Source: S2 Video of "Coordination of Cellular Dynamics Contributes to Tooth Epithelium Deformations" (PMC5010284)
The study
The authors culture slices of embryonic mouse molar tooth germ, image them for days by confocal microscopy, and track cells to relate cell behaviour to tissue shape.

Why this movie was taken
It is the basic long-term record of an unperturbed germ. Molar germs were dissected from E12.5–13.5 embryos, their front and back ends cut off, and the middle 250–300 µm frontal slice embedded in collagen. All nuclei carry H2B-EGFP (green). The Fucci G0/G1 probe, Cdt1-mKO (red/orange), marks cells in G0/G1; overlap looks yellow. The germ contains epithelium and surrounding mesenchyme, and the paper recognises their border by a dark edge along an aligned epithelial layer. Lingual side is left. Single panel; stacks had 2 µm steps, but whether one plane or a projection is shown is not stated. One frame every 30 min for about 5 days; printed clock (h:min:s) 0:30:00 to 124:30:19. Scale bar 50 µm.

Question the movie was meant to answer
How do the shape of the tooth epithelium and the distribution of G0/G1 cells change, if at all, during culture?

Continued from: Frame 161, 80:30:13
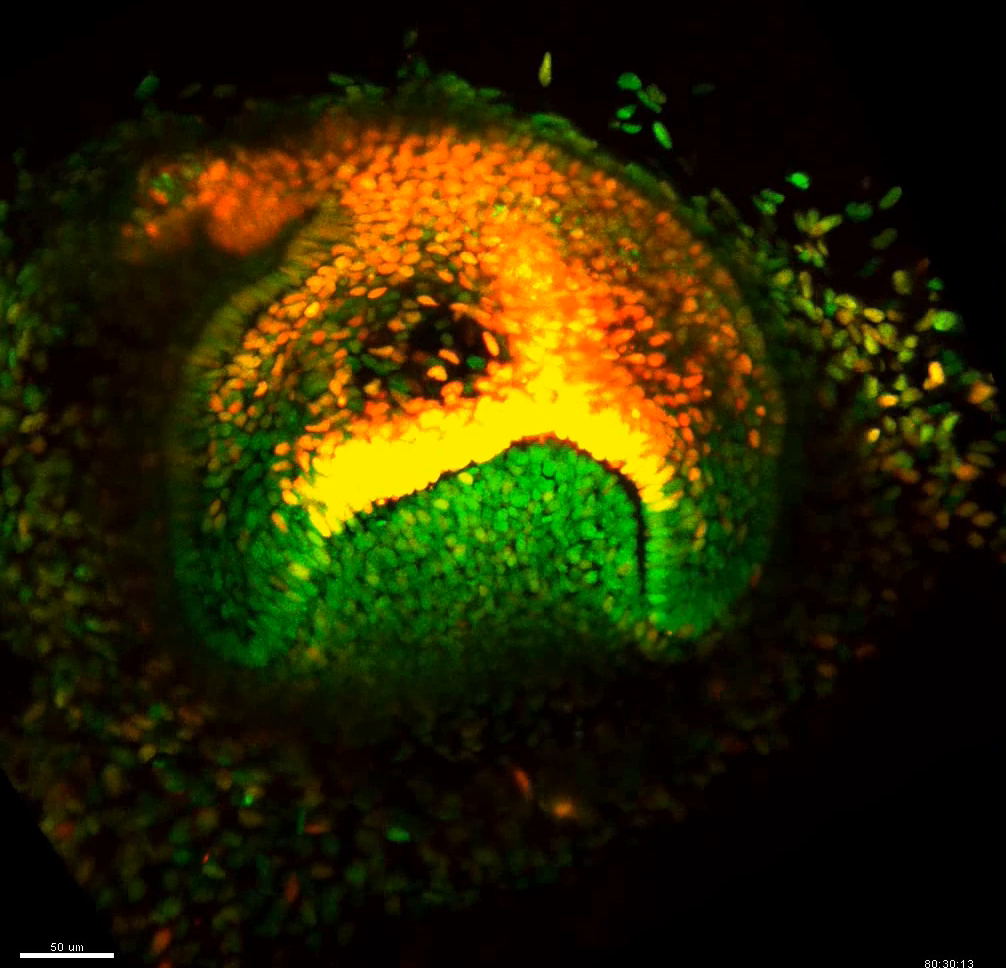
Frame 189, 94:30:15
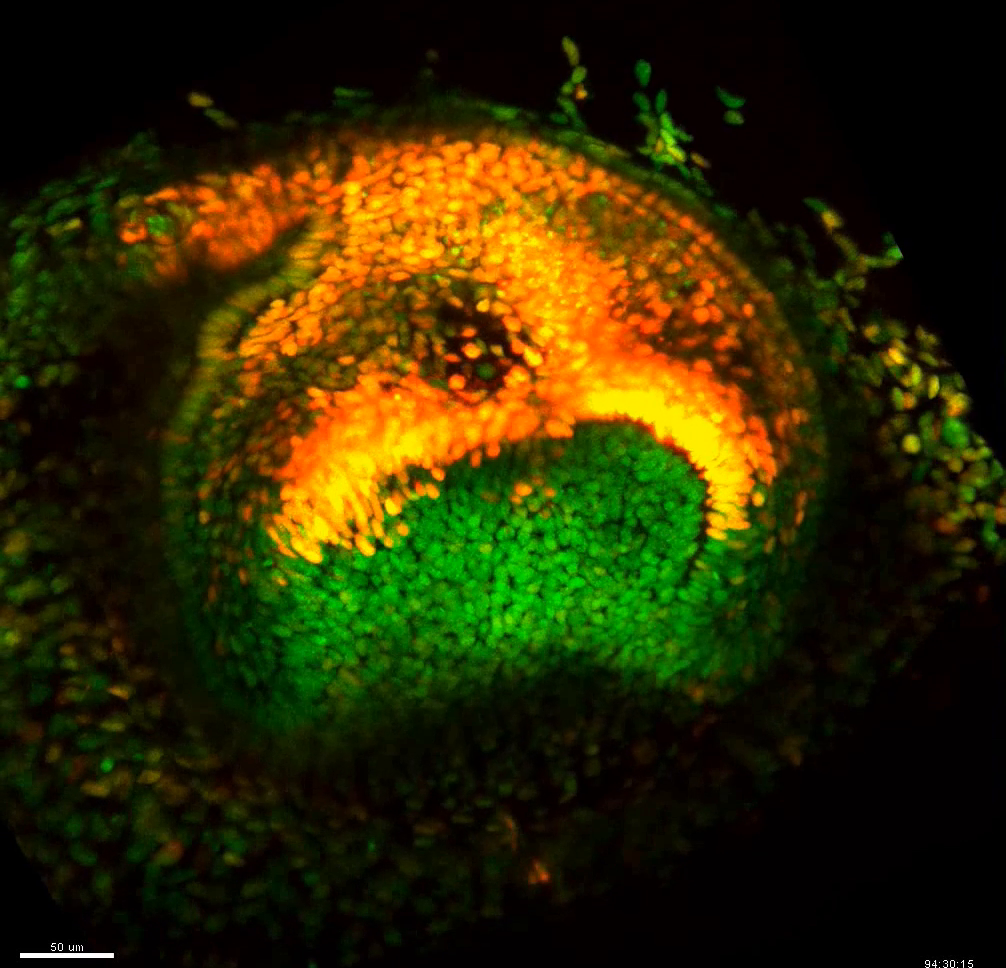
The early bell is probably separating into two inner-epithelium regions, while prolonged G0/G1 continues to spread toward the buccal cervical loop. From about 85 h, tall buccal cells gain mKO one after another down the wall, lengthening the G0/G1 sheet there by roughly 30 µm. The loop beyond stays mKO-poor, so it probably still supplies cycling cells. The buccal wall moves outward by a similar amount, and the buccal part of the papilla rounds into a dome, strengthening the case for a cusp.

On the lingual slope, the sheet dims, its border blurs and separate mKO-positive cells project into the papilla. Because H2B does not take over, as it would with S-phase re-entry, an oblique or shifted plane is likely. It may also exaggerate the indentation between the two regions, sharpest near 92 h. The small mKO-positive cluster beneath could be epithelial cells cut obliquely or mesenchymal cells in G1.

Buccal core cells now spread apart and nearly all become mKO-positive, probably as slow-cycling stellate reticulum. The cord-like band persists beside them, so its earlier fading was not complete loss; small H2B-bright specks at its oral end suggest that some of its cells are still dying.

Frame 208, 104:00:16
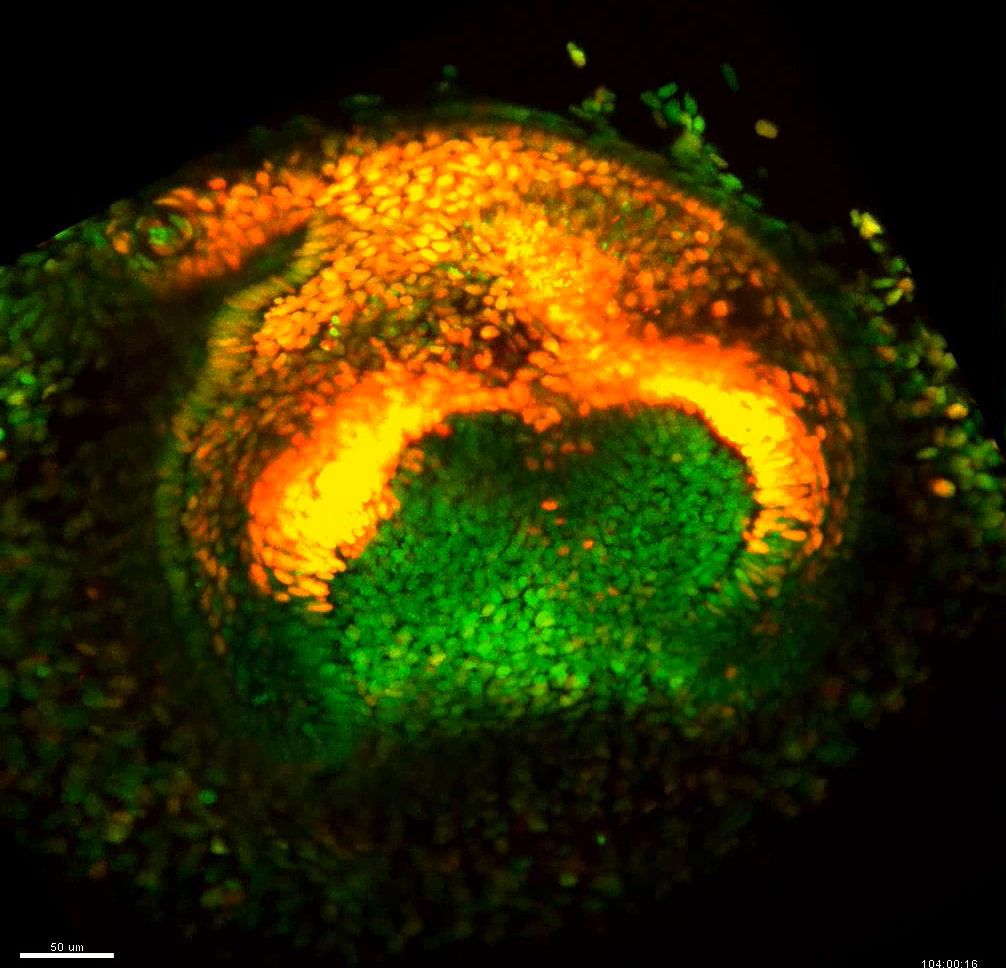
The early bell is acquiring a two-cusped outline: the papilla now pushes up a lingual dome beside the buccal one, leaving a shallow dip of inner epithelium between them. The lingual roof rises and rounds mainly from about 97 to 101 h, while the buccal wall moves outward by roughly 25 µm. The dip may depend on the plane, since the authors' companion view of this germ still shows one broad arch at this time. If real, papilla growth could produce the fold, but in other explants cap-to-bell shaping depends largely on papilla tension and little on proliferation (PMC12079774). Strong mKO covers both outer slopes and is weaker in the dip, so brightness alone does not locate secondary knots.

The lingual sheet regains intense mKO and a sharp border, supporting a plane effect behind its earlier dimming. Prolonged G0/G1 spreads about 25 µm toward the lingual loop and less far buccally, where weakly positive tall cells lie ahead of the bright sheet. Beneath the dip, H2B dims and blurred mKO-positive nuclei appear, possibly epithelium out of focus; deeper mKO-positive cells scatter through the papilla.

The stellate space partly fills with cells. At about 102–103 h bright, compact bodies in the lingual core split into several H2B-rich fragments, probably cell death.

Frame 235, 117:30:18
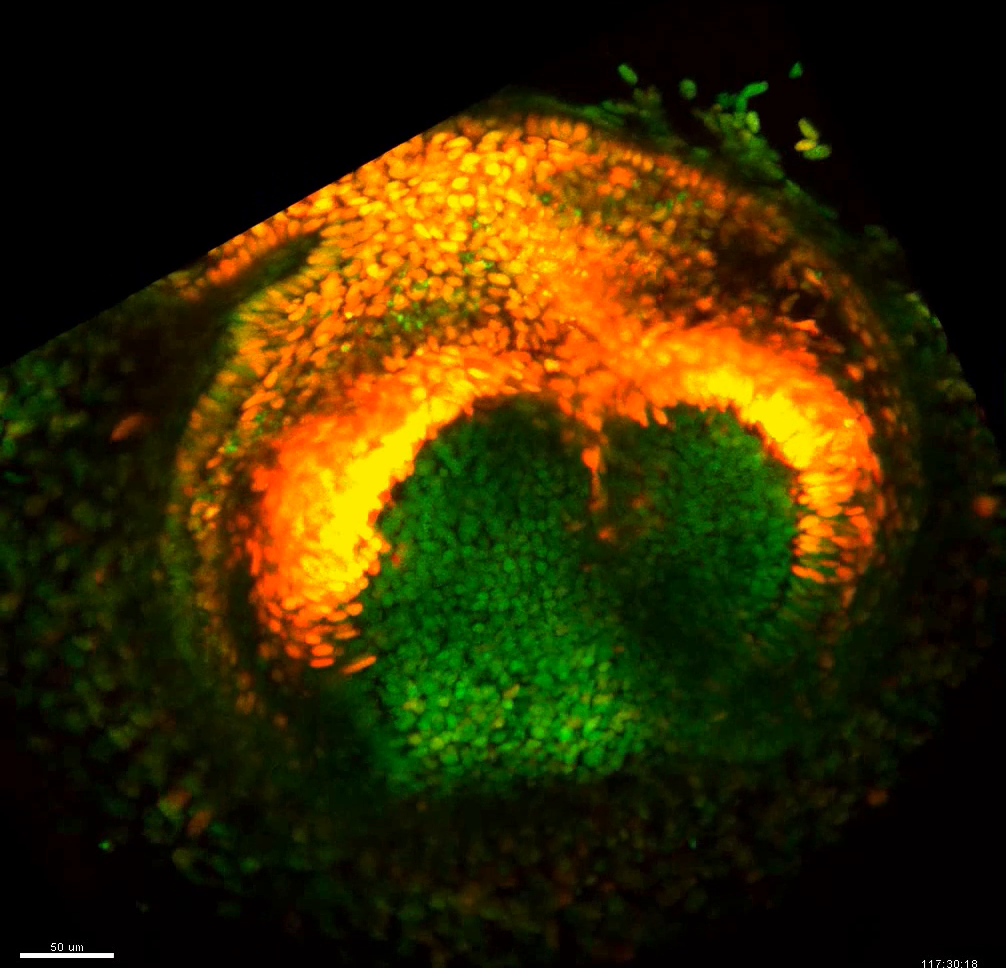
The early bell is turning into a clearer two-cusped germ, as the inner epithelium between the domes is drawn into a groove and prolonged G0/G1 spreads toward both cervical loops. The mKO-positive edge advances about 30 µm down the lingual wall and roughly 20 µm down the buccal one, nearly all of it by about 112 h. Tall cells ahead of the buccal edge gain mKO in turn, while both loop tips stay mKO-poor. The buccal wall shifts outward by about 25 µm, widening the papilla, and both domes round. Papilla growth may stretch the slow-cycling sheet over the domes. Groove sharpening itself need not involve division: in other molar explants it continues when proliferation is blocked (PMC12079774).

Beneath the dip, mKO-positive cells gather in a loose line between the domes from about 108 to 113 h. By 115 h the upper ones form a strand continuous with the epithelium, while most deeper ones disappear. Some may therefore belong to a groove cut obliquely, though invading cells or mesenchyme in G1 remain possible. The papilla stays mKO-poor; its H2B dims beneath the buccal dome, perhaps through light loss or a plane shift.

Buccal stellate-like cells spread further apart. In the lingual core, clustered H2B-bright, mKO-poor specks become more numerous, probably fragments of dying cells.

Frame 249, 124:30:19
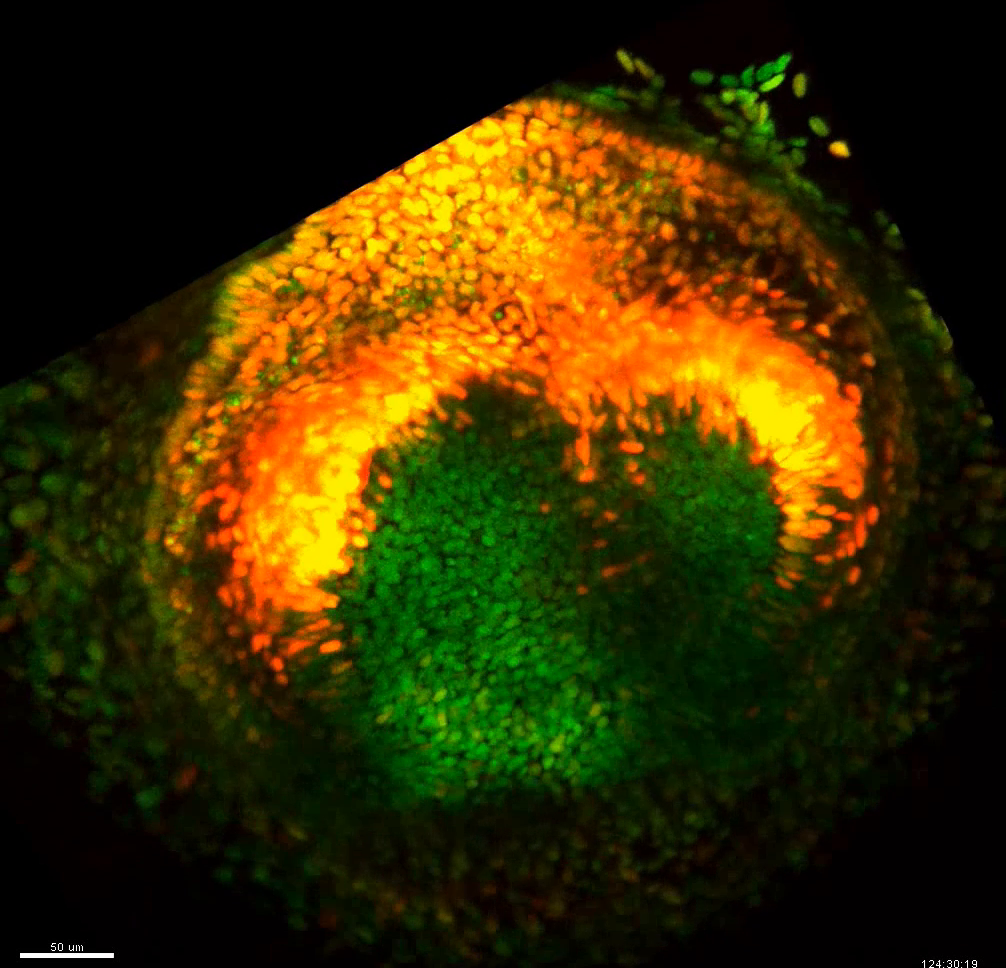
The germ ends the recording as a two-cusped early bell whose inner epithelium holds a prolonged G0/G1 state. The advance of that state has stalled: neither the lingual nor the buccal mKO front makes a clear net gain, and the compact lingual edge gives way to separate positive cells. Both loop tips remain mKO-poor, so they probably still cycle. Shape still changes. By 122.5 h the lingual wall moves outward by about 23 µm and steepens, while the buccal wall shifts only about 5 µm the same way, so the middle of the papilla widens by roughly 18 µm. Papilla growth could do this, though a changing plane may exaggerate it.

After about 122 h, both inner borders turn ragged, much of the apparent widening disappears, and deeper mKO-positive cells reappear between the domes. Such simultaneous change favours a shifted or oblique plane over cells leaving the epithelium, and suggests that the deeper cells' earlier disappearance was not true loss. H2B-bright fragments persist in the lingual core, so some cell death probably continues there.

Over five days, G0/G1 thus passes from a small tip group to most of the inner epithelium as the bud becomes a bell; whether one causes the other remains untested here.

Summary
The molar germ folds while its epithelium divides into slow-cycling and cycling regions. At 0.5 h it is a late bud. Most basal cells lose Cdt1-mKO by about 8 h, probably entering S phase, and many regain it by 17 h. From 20–24 h a compact tip group enters lasting G0/G1 and behaves like a primary enamel knot through 36 h, while mKO-poor flanks swell around it. By 52 h cervical loops enclose the papilla, making a cap. The oral-side core turns mKO-positive between about 46 and 58 h, and the knot's domain extends into the core and down the inner enamel epithelium, reaching about 190 µm by 80 h in an early bell. Both loop tips stay mKO-poor and probably feed growth. Probable nuclear fragments appear at the oral end of the knot's stalk from about 60 h and later in the lingual core. From about 97 h a second dome rises, and by 124.5 h the germ has a two-cusped outline. Growth beside a slow-cycling sheet could enlarge the loops, but the bending may depend more on cell-shape change and papilla tension, as in other molar explants (PMC6761786, PMC12079774). Late plane shifts blur some borders.

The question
Both change, and the movie answers clearly at the tissue level. The epithelium passes from bud (0.5 h) to flattened bud (24 h), cap (52–65 h), early bell (80–94 h) and a two-domed outline (104–124.5 h). G0/G1 cells begin scattered in the neck, core and tip, gather into a tip cluster at 24–36 h, then occupy most of the inner epithelium and core, sparing the loop tips. Their fronts advance until about 112 h and then stall.

It answers only partly at the cell level. Without tracks, recruitment cannot be separated from movement, mKO alone does not separate G1 from G0 or identify knots, and causality is untested. The groove and ragged borders after 92 h may include oblique cutting; the authors' companion view of this germ still shows one broad arch at about 107 h.

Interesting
1. Papilla cells beneath the bud gain mKO together by 24 h, lose it by about 34 h, then stay mostly mKO-poor beside the G0/G1 epithelium. A knot-derived signal might promote their cycling. I am moderately sure of the pattern and unsure of the cause, since probe expression may be low. EdU labelling, and FGF inhibition or knot ablation, would test this.

2. G0/G1 stays continuous across the inner epithelium as two domes form, with only weaker mKO in the dip. Cusp folding may therefore not require the sheet between to resume cycling, which fits the proliferation-independent sulcus sharpening reported in other explants (PMC12079774). Confidence is moderate, given saturation and plane shifts. Three-dimensional tracking with EdU and secondary-knot markers such as Fgf4 would test it.

3. H2B-bright specks collect at the stalk's oral end from about 60 h, and bright bodies in the lingual core break up at about 102–103 h. This may be knot and core cell death continuing in culture, as the primary knot is removed by apoptosis in vivo (PMC5845891). Confidence is moderate for fragmentation and low for its role, including in the lingual space that opens from about 56 h. Caspase-3 labelling, hyaluronan staining and serial planes from several germs would distinguish loss from matrix swelling.

